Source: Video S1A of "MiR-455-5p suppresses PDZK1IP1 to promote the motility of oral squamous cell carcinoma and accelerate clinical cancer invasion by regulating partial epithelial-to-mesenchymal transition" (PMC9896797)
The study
The authors change the level of the microRNA miR-455-5p, or of its candidate target gene PDZK1IP1 (protein MAP17), in human oral cancer cell lines and test what this does to cell movement.

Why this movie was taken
It is the control of a pair. HSC-3 cells carrying the control vector are filmed by time-lapse microscopy in a 2.5D collagen-coated culture, for comparison with HSC-3 cells overexpressing miR-455-5p. Single panel, greyscale transmitted light (it looks like phase contrast), with no fluorescent marker described. The printed clock runs from 0:00:33 to 16:55:43 (h:min:s), about 17 h, with about 221 distinct pictures. Scale bar 200 µm.

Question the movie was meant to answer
How do these cells move over the filming period, and how do they behave relative to their neighbours?

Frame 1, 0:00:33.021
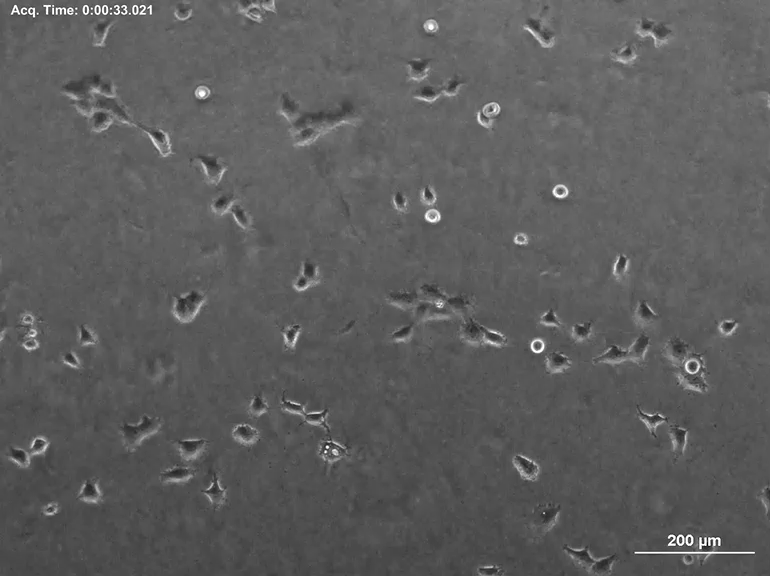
HSC-3 cells, from a human tongue squamous carcinoma, are sitting on collagen, where each can crawl by pushing out an actin-rich front, gripping the matrix through integrins and pulling up its rear by actomyosin contraction. As carcinoma cells of epithelial origin they can also hold on to one another through cadherin junctions, so their movement is a balance between matrix traction and neighbour adhesion. The study asks whether miR-455-5p shifts that balance, perhaps through PDZK1IP1. These are probably the control-vector cells, carrying only their own level of the microRNA, so they set the baseline.

The culture starts sparse, with wide stretches of open collagen. Most cells have already attached and spread, mostly 30 to 50 µm across, with angular or spindly outlines and pointed corners that suggest tension against adhesions. Many are alone, while others touch in pairs or in clusters of several cells; one cluster is linked to an outlying cell by a long, thin process, which could be a stretched contact or a tail. A minority are round and strongly refractile, so they are weakly attached, but one frame cannot say whether they are still settling, dividing or dying. Direction and speed, and whether contacts last, also remain open.

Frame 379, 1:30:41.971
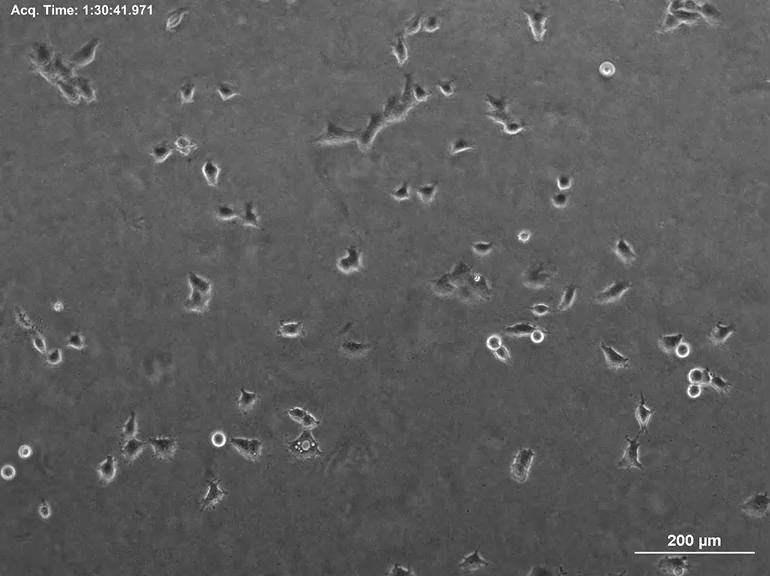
The HSC-3 cells are crawling and dividing at once, and their contacts are mostly temporary. Cells change outline and heading within about 15 minutes, consistent with protrusions extending and collapsing. The outlier's long process gave way between about 30 and 45 minutes while its parent cluster drew away, so traction probably exceeded what that contact could hold. The central cluster also loosened, shedding single cells onto open collagen. Cohesion is not lost everywhere: the upper group stretched into a chain of roughly 200 µm whose cells still touch.

Several round cells were mitotic, settling part of the earlier question. One beside the upper-left cluster split within 15 minutes; its daughters had respread by 30 minutes and now sit about 65 µm apart. Another stayed round for an hour before dividing. Other cells have newly rounded, probably entering mitosis, while one small round body barely changed and may be dead or unattached.

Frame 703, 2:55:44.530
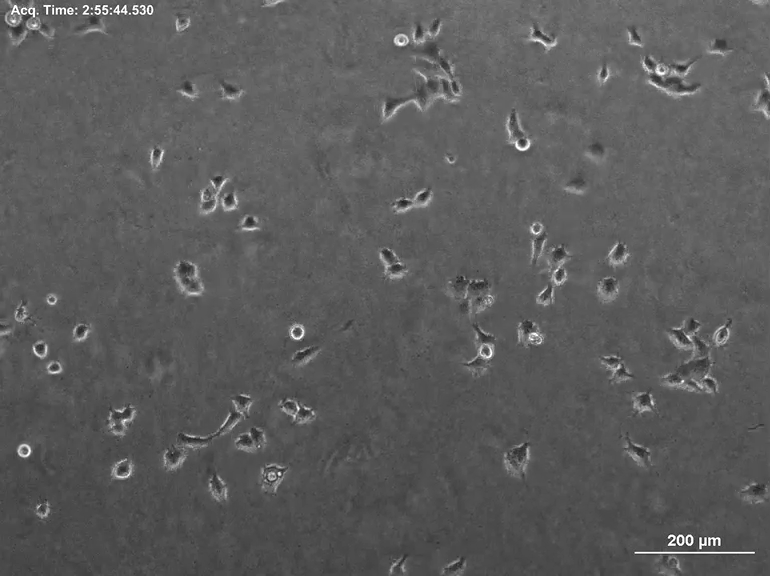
The HSC-3 cells are reworking their groups rather than simply scattering. The upper chain shortened without breaking: its free end was drawn in by roughly 100 µm and the cells packed against the group at its other end. Their junctions therefore carried tension, probably from actomyosin contraction or pulling by leading cells. The upper-left cluster also shifted together, toward the edge of the field.

Division keeps supplying new cells. One isolated spread cell rounded within 15 minutes, split about 40 minutes later, and its daughters respread close together. Round cells in the right-hand group also flattened, leaving a broader patch of touching cells there, so clusters can grow through division as well as encounters. Another cell rounded while still touching its neighbour and remains round, probably in mitosis.

Two young neighbours above the centre spread, separated, then lost sharpness; they changed focal level, perhaps by entering the collagen, though flattening could contribute.

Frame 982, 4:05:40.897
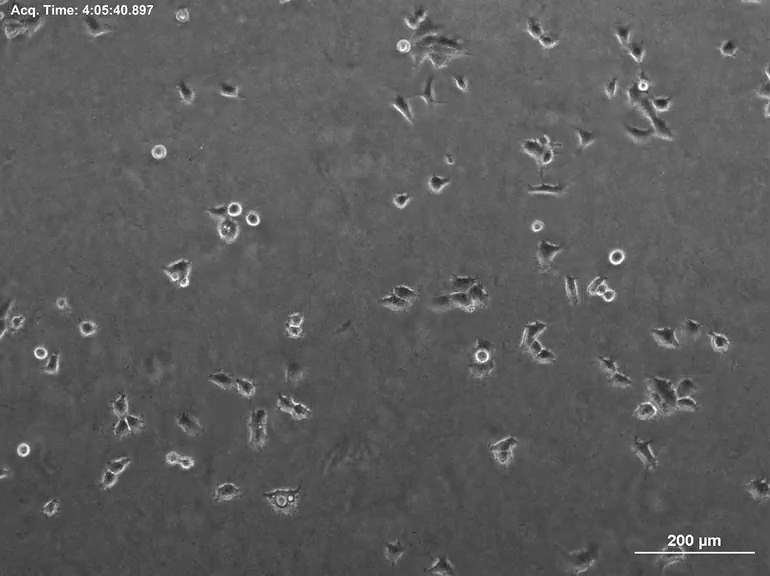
The HSC-3 cells keep exchanging partners: contacts that held under tension earlier are now failing. The cell at the free end of the upper chain broke away by 3:15, and others followed it onto open collagen, while those left behind packed into a flat, compact group. The right-hand patch likewise split into a core and separate cells. One spindle-shaped cell right of the centre crawled away from a neighbour, drawing a tether out to about 50 µm before it gave way; that cell now lies broadside, joined by a thin process to the cluster above. Traction probably outpaces junction strength locally, while crawling makes new contacts.

Division continues at about 35 minutes or longer from rounding to split, with daughters respreading near each other. The round cell attached to an elongated neighbour has divided, leaving a small cluster. A different round cell, lying on a spread partner, has stayed round throughout, so slow mitosis or poor health remains possible.

The blurred pair sharpened again within 20 minutes, so lasting entry into the collagen now looks unlikely.

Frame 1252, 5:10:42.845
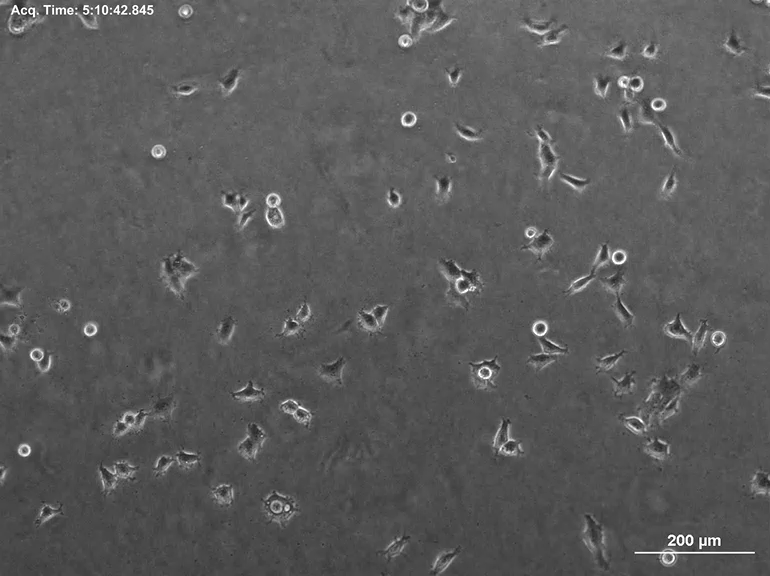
The HSC-3 cells now show that contacts differ in how well they hold: cell pairs can travel together while larger groups come apart. Two cells left of centre stayed joined as they shifted about 50 µm, and recently divided neighbours respread without fully parting. Farther left, a broad cell pulled out of its cluster and crawled roughly 75 µm, with a round cell moving alongside, probably tethered to it. The upper-right group and the right-hand patch kept loosening, which fits junctions yielding to traction.

Division continues. The round cell left behind in that cluster split between 4:35 and 4:50, and its irregular, blebby daughters were spreading by 5:00. A spread cell above the centre rounded within 10 minutes. Its neighbour compacted at 5:00 but was elongated again by 5:10 without dividing, so brief rounding can reflect retraction alone.

The round cell on the spread partner has now stayed round for over two hours, making ordinary mitosis less likely; arrest or death is possible.

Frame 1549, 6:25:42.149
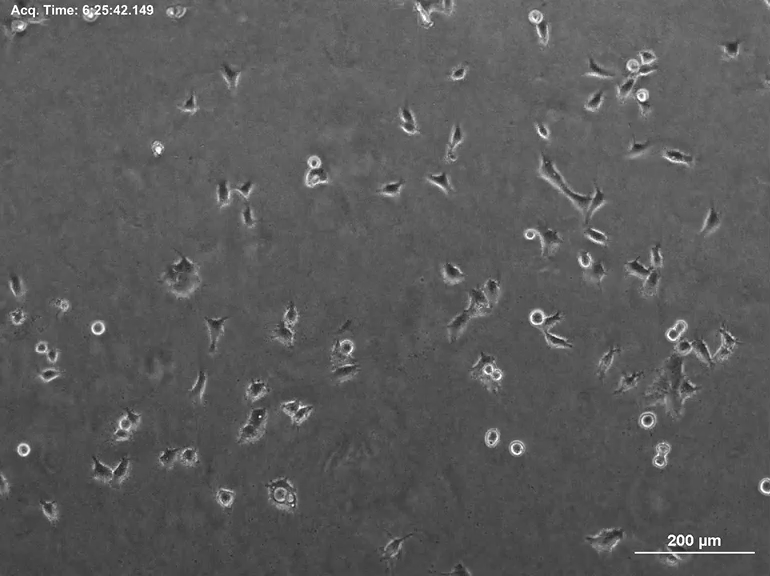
The HSC-3 cells remain motile while many pass through division together, so mitosis keeps renewing contacts that crawling breaks. The round cell above the centre, one in the right-of-centre group and one beside the right-hand patch all split by about 5:50; their daughters have respread close together or touching. One round-up beside that patch, visible by 5:25, split only after 6:10.

The round cell lying on its spread partner is now two smaller bodies, which favours a delayed division over my earlier suspicion of arrest or death, though fragmentation is possible. A lone round cell at upper left became blebby and irregular without spreading, so it is probably dying.

Contacts can also carry load. After a spindle cell touched the upper-right column, the column stretched into a strand of about 120 µm, still joined to it. One spread cell crawled steadily for about 90 µm, its round companion attached. The central cluster meanwhile loosened, whereas the left cluster stayed compact.

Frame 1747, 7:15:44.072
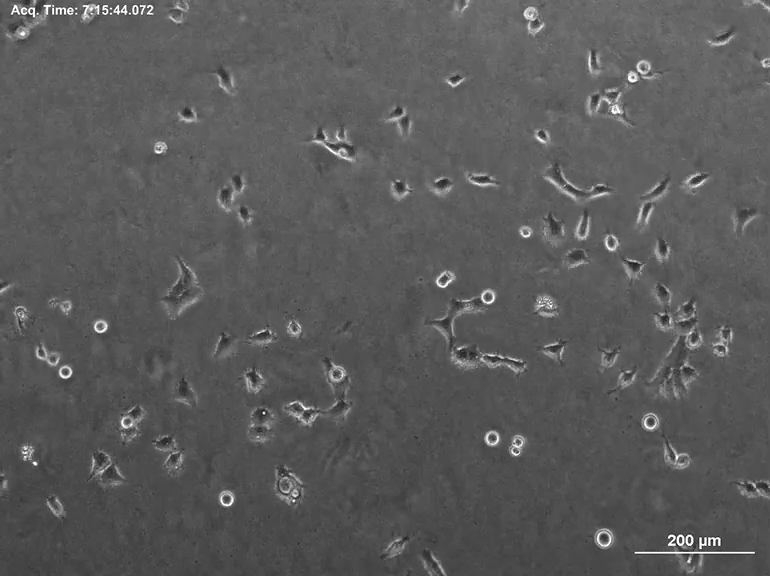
The HSC-3 population is losing cells as well as making them, while survivors keep swapping neighbours. Two smooth round cells, one right of centre beside spread neighbours and one alone at lower left, broke into clusters of refractile beads within 10 minutes and stayed that way. This fits apoptosis, in which actomyosin-driven blebbing breaks up the cell. Roundness therefore precedes both division and death.

The two bodies on the spread partner flattened by 6:50 into a row of touching cells, so that cell did complete a very slow division and my suspicion of death was wrong. By 7:15 this row had joined the loosened central cluster, showing that crawling and respreading daughters can rebuild multicellular strands. A cell above that cluster rounded by 6:35 and is only now splitting; another within it rounded by 7:00.

In the upper-right strand, the cell at one end pulled free between 6:50 and 7:00 and approached another spindle cell, while the remainder held together. The compact left cluster drew out into a tapered crescent without shedding cells, probably under traction from one end.

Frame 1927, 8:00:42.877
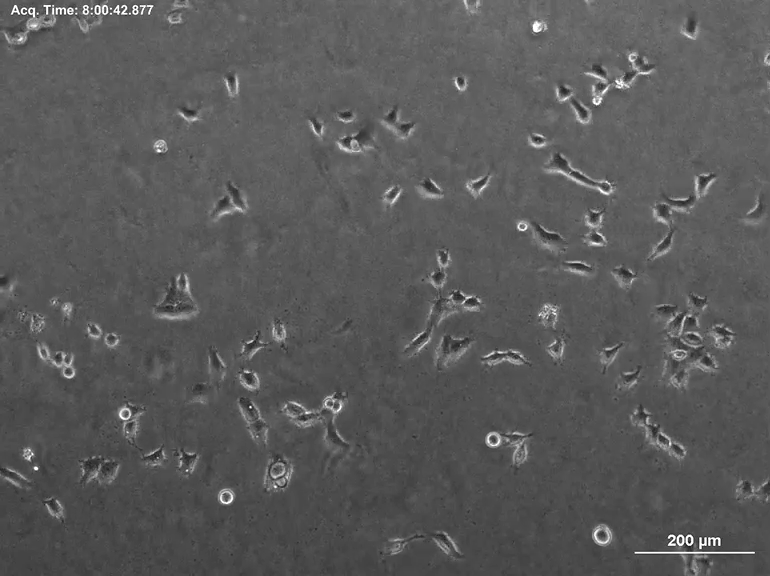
The HSC-3 cells are now building strands largely from newly divided cells, while crawling pulls other strands apart. The round cell above the central cluster completed its split by 7:20, and the one within it split between 7:20 and 7:30. Both pairs of daughters respread within about 15 to 25 minutes, still touching each other, and became a column and side branch of the cluster. The row that had joined below then came away between 7:50 and 8:00, so that contact held for less than an hour.

Near the scale bar, a lone round cell divided and its daughters met a neighbouring pair, forming a four-cell chain of roughly 90 µm. At the bottom edge, two separate spindle cells extended processes until they bridged, showing that contacts also form by encounter.

The left crescent gathered into a wedge with a broad, flat edge, probably a shared lamella, and shed no cells. The upper-right strand straightened, consistent with tension. The beaded bodies never respread, which supports apoptosis.

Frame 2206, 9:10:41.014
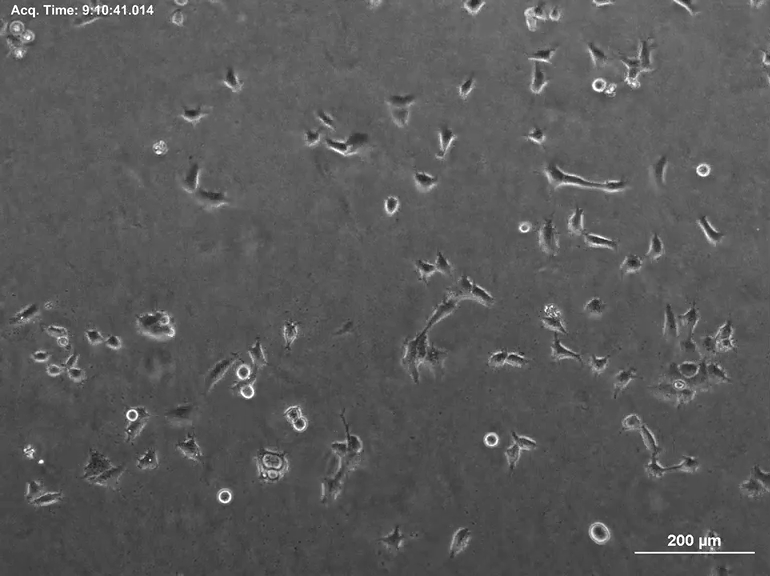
The HSC-3 cells mostly make brief contacts, but a few junctions hold while being stretched. The four-cell group at far right came apart between 8:20 and 8:35, leaving single cells on open collagen, and the bridge between the two bottom spindle cells broke by 8:20. By contrast, the upper-right strand stayed joined as it lengthened to about 130 µm, and the central strand drew out a narrow waist without breaking, even as two cells above it separated.

The left wedge kept its cells together although one rounded by 8:10. Its broad front then collapsed between 8:55 and 9:10, probably through retraction of the shared lamella.

Division continues: a round cell at the top edge split by about 8:20. Two neighbours left of centre rounded separately, at 8:10 and 8:55, so they are not a new daughter pair. Several other cells stayed round for the full 70 minutes, suggesting mitotic delay, poor attachment or damage; one large one turned oval by 8:35 but has not split.

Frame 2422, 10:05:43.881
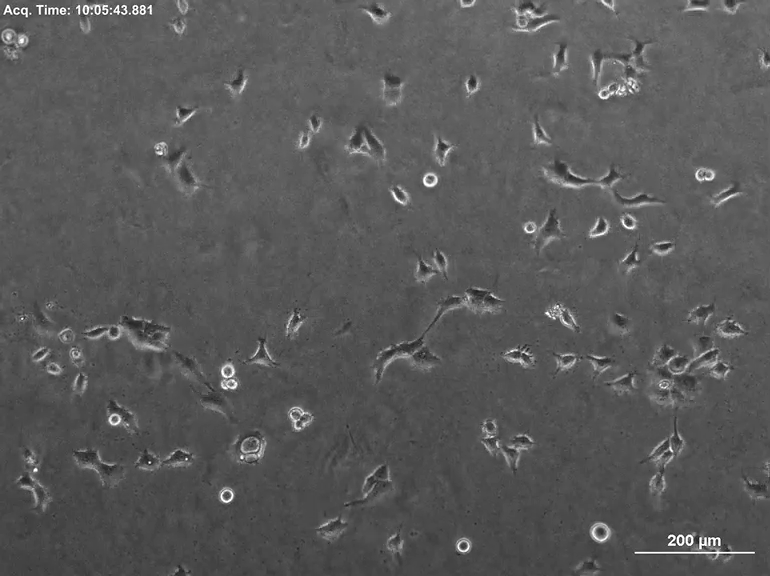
The HSC-3 cells are rebuilding chains end to end, mostly by encounter. Two elongated cells below the left wedge turned and crawled, then lined up between about 9:45 and 10:05 into a strand running from the wedge's edge, while a pair on its other side moved in to touch it. The wedge flattened and lengthened, probably because it now carries tension from both sides. Similarly, a spindle cell met the end of the upper-right strand by about 9:55, extending it to roughly 200 µm. The central strand also lengthened, to about 240 µm, and still holds by a thin waist, whereas the lower-centre column parted after 9:55.

Time spent round before division varied widely. A cell right of centre, round since about 6:25, split only by 9:20, and its daughters respread into a four-cell group. By contrast, one cell in each of two round pairs left of centre split within about an hour of rounding, and a lone cell at right took about 40 minutes, from 9:10 to 9:50. Long rounding is therefore the exception rather than the rule here. The large round cell lost its oval shape without dividing, so arrest or poor attachment remains possible.

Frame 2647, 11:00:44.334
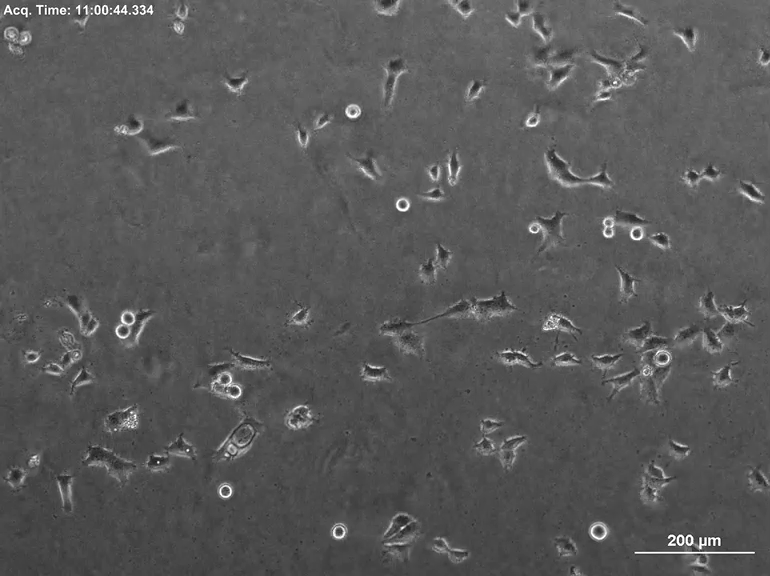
The HSC-3 cells' new end-to-end chains proved short-lived, so encounter alone does not make a durable junction. The strand below the left wedge separated by about 10:20, its cells drawing in around three round cells, where another crawler joined them. The spindle cell added to the upper-right strand left by about 10:40, while the older cells of that strand stayed joined. The central strand still holds by its thin waist, although one cell dropped from its lower end.

Mitotic rounding probably dismantled the wedge: two cells rounded by 10:40, leaving one elongated neighbour, while the pair at its side crawled off. Elsewhere, one cell rounded by about 10:10 and split after 10:50; a longer-round cell above the centre split by 10:30 and its daughters respread near a neighbour.

The round cell on a spread partner at lower left broke into beads after 10:50, after about six hours round, suggesting apoptosis. Nearby, a cell that has carried several rounded bodies since the start elongated, so it is alive. Its main body was about 10 µm wide at first and about 25 µm by 7:00; such slow growth of several bodies fits swelling vacuoles better than a single engulfed cell, which remains possible.

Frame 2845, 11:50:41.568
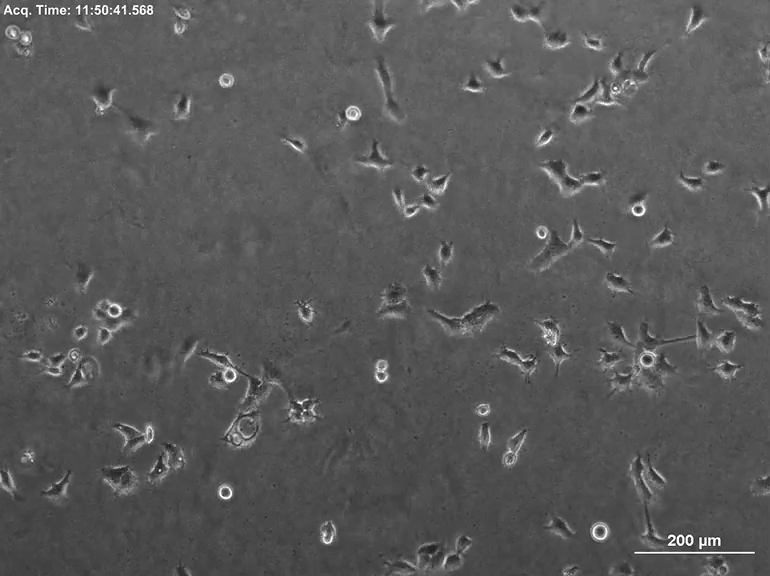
The HSC-3 central strand finally gave way: its waist, which had held for more than two hours, broke between 11:30 and 11:40. Its halves drew apart into a compact pair and a crescent, suggesting release of tension. Stretching therefore delayed separation rather than preventing it, although the frames cannot show whether the junction or a cell tail failed. The upper-right strand is the more durable one: its original cells have stayed in contact since about 6:00, and it has shortened and bent rather than thinning to a waist that breaks.

Daughters also found new partners. The pair from the split after 10:50 respread by 11:25, briefly bridged toward a round cell, then crawled to a spread neighbour by 11:40. The round cell meanwhile shifted about 40 µm alongside its elongated partner, probably towed by it. Nearby, a cell that had been round for about an hour split by 11:25, and its daughters spread beside three others.

One cell below the central strand rounded by 11:10 and split after 11:40. The vacuole-bearing cell became linked into a longer chain, while the lower-right group stretched into a column of about 150 µm. The large round cell remains undivided.

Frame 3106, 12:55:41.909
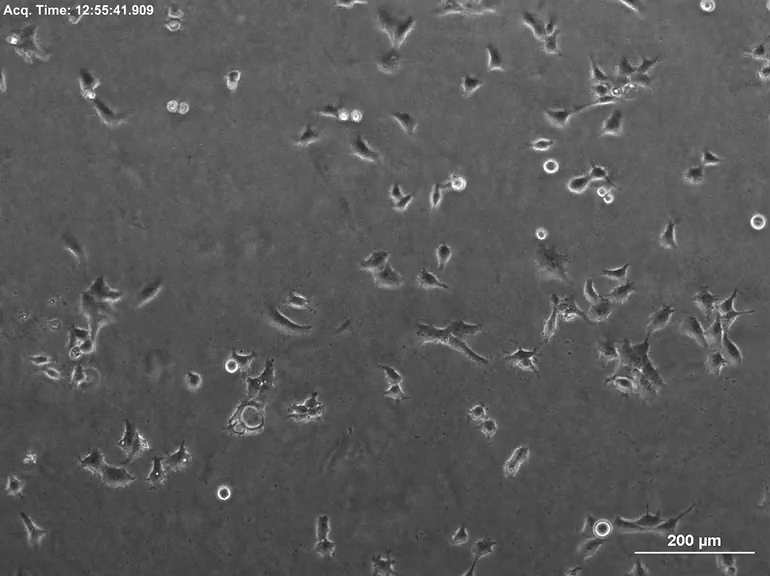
The HSC-3 cells are dividing in many places at once, and mitosis both loosens and enlarges groups. The upper-right strand, whose cells had stayed joined since about 6:00, lost an end cell: it drew away between about 12:20 and 12:30 and was fully round by 12:40, probably because mitotic rounding weakens adhesion. At the other end, an elongated cell brought its round companion roughly 50 µm to the strand, where it divided between 12:30 and 12:40. A dividing cell can therefore keep enough attachment to be towed.

The round cell in the radial right-hand cluster split around 12:10; by 12:20 that area had flattened, and the neighbours later packed into a denser patch. The cluster's long process to the far-right group had gone by 12:10. At upper left, one cell rounded by 12:10 and split after 12:40.

Contacts elsewhere stayed changeable. The lower-right column collapsed and respread sideways, whereas left-hand cells flattened into a joined column. The large round cell remains undivided.

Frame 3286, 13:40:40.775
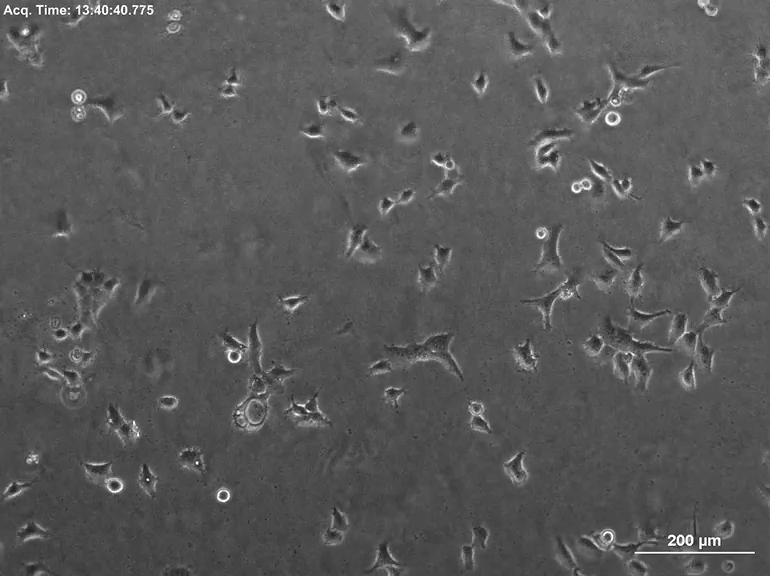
Mitosis is now feeding HSC-3 groups faster than crawling disperses them, at least right of centre. One round cell became oval by 13:00 and split by 13:10. Its daughters flattened by 13:25 beside a spindle cell and a crescent-shaped cell that had lost its long process to the upper-right group, so division and encounter together built a four-cell cluster. A spread neighbour rounded by 13:10, losing contact with its partner, and split after 13:30. The round cell carried by an elongated partner divided by 13:25 and its daughters stayed with that partner, so mitotic cells can keep some adhesion.

At far right, a cell that had rounded by about 12:25 split by 13:10, an ordinary interval, and its daughters have spread. The large round cell contrasts with it: after nearly six hours round it turned oval at 13:00 and showed two bodies by 13:10, favouring a very delayed division over arrest, although one body remains round.

Loss of contact continues elsewhere: the lower-left group became single cells, one newly rounded, and the right-hand patch loosened around an elongated core.

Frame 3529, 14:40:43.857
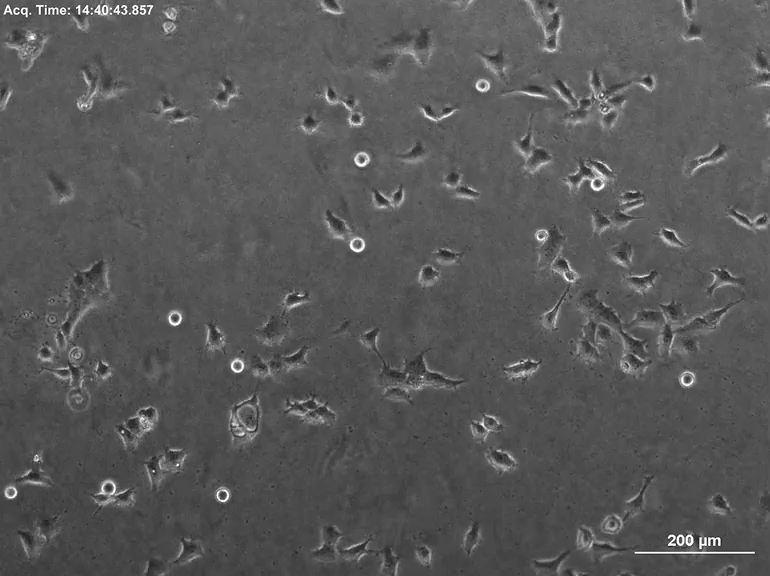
A new wave of HSC-3 cells is entering mitosis, and rounding removes them from the crawling population. Three cells left of the upper centre rounded by 14:10, one going from fully spread to round within 10 minutes, and all remain round. Another left the right-hand patch and was round by 13:50, and one at left rounded only after 14:30. None of these has visibly split, so mitosis is probable but unproven.

Earlier round cells did divide. The one beside the upper-right group split by 13:50 and its daughters flattened into that group; an upper-left one split by about 14:00, its daughters respreading against their neighbour.

The four-cell cluster right of centre stretched into a column, then lost its top cell by 14:40, so the earlier gain from division was temporary. A cell leaving the compact central cluster still trails a process of roughly 40 µm, probably a stretched contact. The vacuole-bearing cell has separated from its chain, whereas the right-hand patch linked up with outlying cells.

